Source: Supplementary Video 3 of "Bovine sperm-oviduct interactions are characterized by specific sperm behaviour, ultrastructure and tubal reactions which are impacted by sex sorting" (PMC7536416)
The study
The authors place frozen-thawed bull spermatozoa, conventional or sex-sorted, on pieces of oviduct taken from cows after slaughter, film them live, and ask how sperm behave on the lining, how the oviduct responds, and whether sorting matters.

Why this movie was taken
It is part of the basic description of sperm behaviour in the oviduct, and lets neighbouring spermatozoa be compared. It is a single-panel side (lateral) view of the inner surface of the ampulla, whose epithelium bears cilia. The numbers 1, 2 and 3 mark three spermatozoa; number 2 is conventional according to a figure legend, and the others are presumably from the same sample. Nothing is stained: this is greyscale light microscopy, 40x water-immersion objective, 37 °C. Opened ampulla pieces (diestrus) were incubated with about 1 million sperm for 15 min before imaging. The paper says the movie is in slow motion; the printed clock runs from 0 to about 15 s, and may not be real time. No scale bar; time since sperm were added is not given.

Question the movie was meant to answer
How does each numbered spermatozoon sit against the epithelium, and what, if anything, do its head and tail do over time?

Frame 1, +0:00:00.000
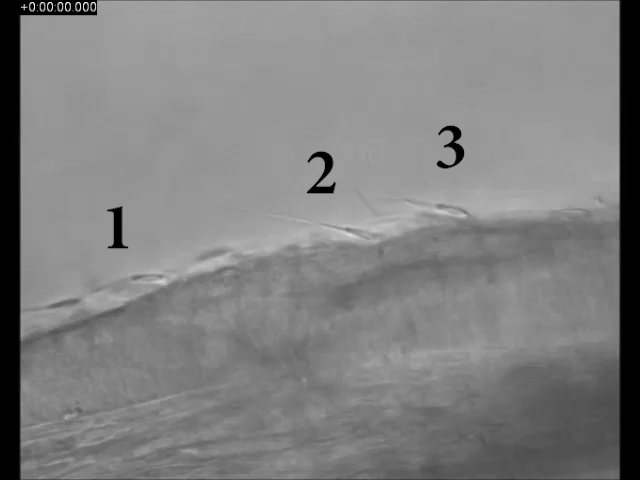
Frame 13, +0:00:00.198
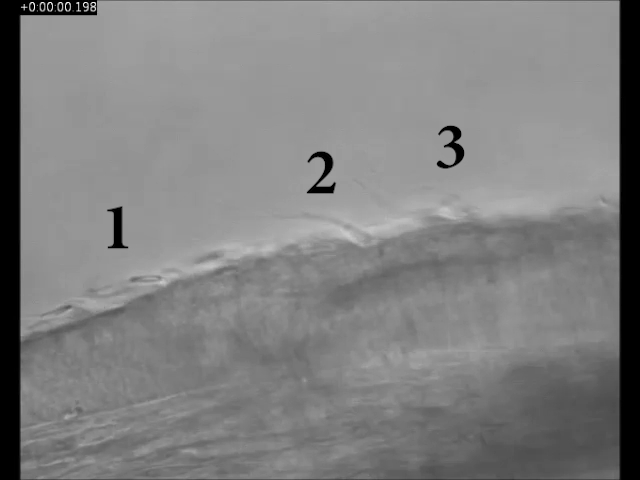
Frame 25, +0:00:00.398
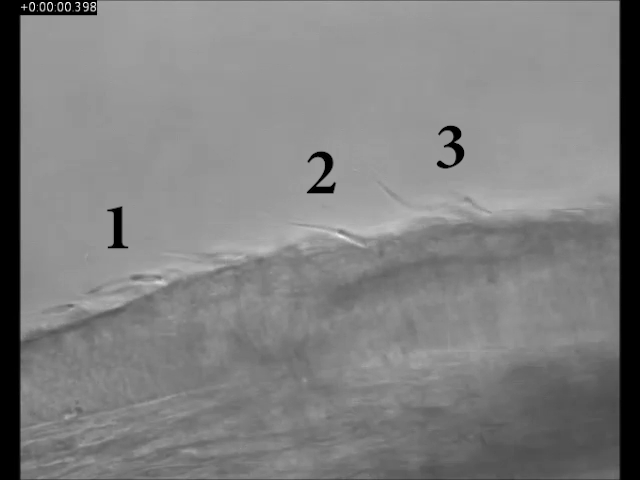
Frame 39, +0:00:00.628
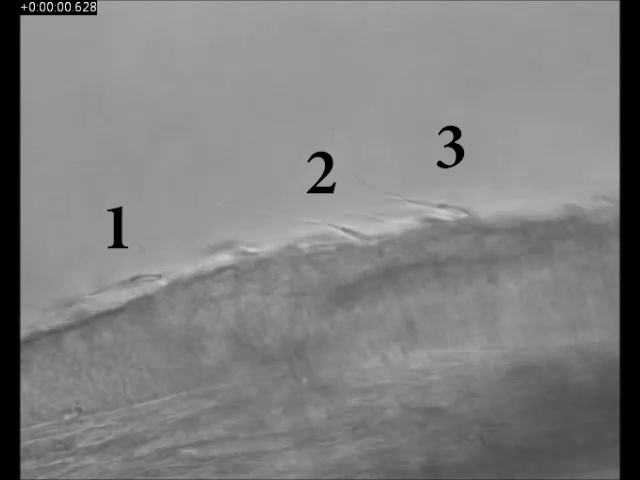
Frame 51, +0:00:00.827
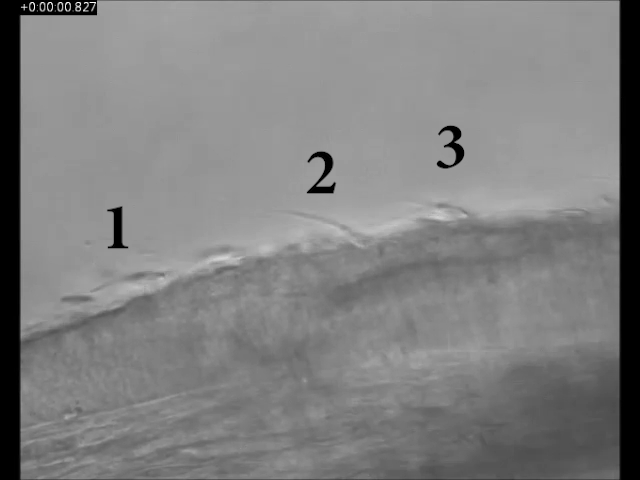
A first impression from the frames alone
The unnumbered body repeats an asymmetric sawtooth: abrupt rise away from the epithelium, then slow sinking back. Seen in the kymograph: about fourteen similar events, each with a sudden lift followed by a gradual return, while the tissue edge below stays flat. Onsets read by eye lie near frames 18, 71, 118, 172, 230, 279, 327, 370, 421, 467 and 516, so the spacing is about 45-58 frames (0.8-1 clock second). Fine vertical stripes, strongest just after onsets, show large image-to-image jumps inside each slow event. Inference: the slow rhythm may be a stroboscopic, time-stretched copy of a much faster cycle, such as a ciliary power and recovery stroke or a tail beat, because ciliary beating at the published 17-20 Hz is close to or above the limit for 30 images per second. The asymmetry would then carry real waveform information, although time could be reversed. The alternative is a real slow cycle: a tether or tail snaps the head outward and cilia or flow press it back. Such a stick-slip cycle of a bound sperm would be new if it persisted at high frame rate.

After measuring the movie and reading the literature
Slow sperm bobbing is a strobe illusion
A sperm-like body on the cow oviduct lining seems to jump up and sink back about once a second, but the uneven timing of the movie's frames shows that it really moves about 29 times a second, and probably in the opposite order: a slow lift followed by a fast drop.

The body between sperm 1 and 2 does trace a sawtooth on screen: abrupt lift, slow sinking, fine stripes near each lift, 1.1-1.24 Hz at first and 0.5-0.8 Hz after about 8.5 s. The tissue does not share it. Is a sperm slowly slipping and re-seating, or is the camera strobing a fast beat?

No high-speed film of it exists, but the movie holds a partial test. Its printed clock steps by 30 or 40 ms, with about one larger gap a second. A true 1 Hz motion would hardly notice this unevenness; one near 30 Hz would be displaced by a noticeable part of a cycle, making stripes. The stripes stay about 10.17 Hz above the slow frequency while both drift, as the 30-30-40 pattern would produce.

Folded at a drifting rate near 29 Hz, the frames predict held-out images better than the slow cycle (65% v 41%); shuffled timing never exceeds 37%, and scaling the unevenness peaks at its printed size. The fast fold wins in 15 of 15 cycles and at 5 of 5 sites of this movie, though weakly at sperm 1. The slow cycle is therefore a sampling artefact. The first reader's main idea is right, but the rate is about 29 Hz, not 17-20.

Against it: 71 Hz fits equally well, and only biology excludes it, since bull sperm beat near 24-26 Hz and cilia here at 8-21 Hz. Short-window fits with four harmonics often favour other bands, and a drifting particle checks the clock only weakly. In other movies the preference is high at 9 of 12 sites in Videos 1 and 7 and at 0 of 12 in Videos 6 and 8: biology or a movie-wide bias, untested.

If 29 Hz is right, the beat is just slower than the camera and the apparent order is reversed: a lift of about 20 ms and a drop of about 5 ms. This shape was measured in one body, blurred when raised. That its tail drives it is inferred; neighbouring sites keep 26-31 Hz, but the labelled immotile sperm 1 also moves, so passive shaking stays possible.

The source passages and Figs 1, 2 and 4 show no beat trace of this body, nor does the supplement. The nearest known result is a sawtooth-like beat in tethered human sperm near 20 Hz. What remains new is one candidate waveform on native tissue. The practical lesson is that this body's slow bobbing should not be read as sperm behaviour.

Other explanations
1. Real slow stick-slip near 1 Hz plus an independent fast shake: about 0.04. For: looks so by eye; in Video 6 a slow 1.4 Hz motion is preferred at some sites. Against: loses in 15 of 15 cycles; stripe offset constant and shared.
2. True rate 71 Hz: about 0.03. Equal fit, as clock times lie on a 10 ms grid; it would restore the apparent time order. Against, from biology only: far above 24-26 Hz in bull sperm and cilia here.
3. True rate 31 Hz: below 0.01; 0.100. Sperm 1 does choose 31.1 Hz, so the method can pick that side.
4. Cilia drive the body: about 0.25 of the cause. For: it lies in the fringe, and sperm 1 moves though labelled immotile. Against: rates above the plotted ciliary range.
5. Camera or stage vibration: below 0.01; tissue has no such line and sites differ.
6. Defocus or rolling mixed into height: likely in part, as the raised phase is faint.
7. Clock not the true exposure time: about 0.02 for this movie, given scale 1.0 and the failed shuffles; the movie-wide split elsewhere keeps it open for other movies.

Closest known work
PMC5680276 (opened), nearest in kind: head-tethered human sperm, about 20 Hz, with a second harmonic and a sawtooth-like curvature in time; it notes second harmonics in free bull sperm. Same: fast beat, asymmetric in time. Differs: human, glass-chamber tethering, tail curvature rather than head or body height on tissue. PMC6199306 (opened): free sex-sorted bull sperm at about 300/s to avoid undersampling; 24 and 26 Hz. Same species and similar rate; not bound to tissue. PMC5134015 (opened): model of sperm on a rigid adhesive wall without cilia; hyperactivated sperm periodically tug away. Differs: no oviduct measurement. PMC9019019 (abstract only): hyperactivation releases porcine sperm from immobilised glycans. Left as new: only a candidate beat-scale lift-and-drop waveform of one body on native bovine ampulla.

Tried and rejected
Alternate-frame splitting did not simplify the motion. A single oscillator with harmonics on even spacing gave no convincing fast candidate; slow 1.16-1.22 Hz or its subharmonic was best in three of four windows. First clock reading failed for missing digit templates, fixed by clustering. A particle spoiled centroid height; affected frames were interpolated or excluded. Particle steps: median 9.2 px at 30 ms, 14.2 px at 40 ms, noisy; trajectory residuals barely favour the clock (3.68 v 3.76 and 3.96 px at degree 5; at degree 3 file index is lowest), so this is weak. Adding harmonics weakens the contrast: with 4 harmonics the body's slow band reaches 0.61 and 29.9-35 Hz reaches 0.78 in some windows, exceeding the 28.9 Hz band in most; such short-window fits are flexible and were not cross-validated. Some fringe columns peak elsewhere (0.3, 3.1, 15.3, 22.7, 43.9 Hz). Sperm 1's fold is weak, 0.16 v 0.077. Other movies were first run with an assumed clock and drift, then redone. Images shown only in omitted file frames were unavailable.

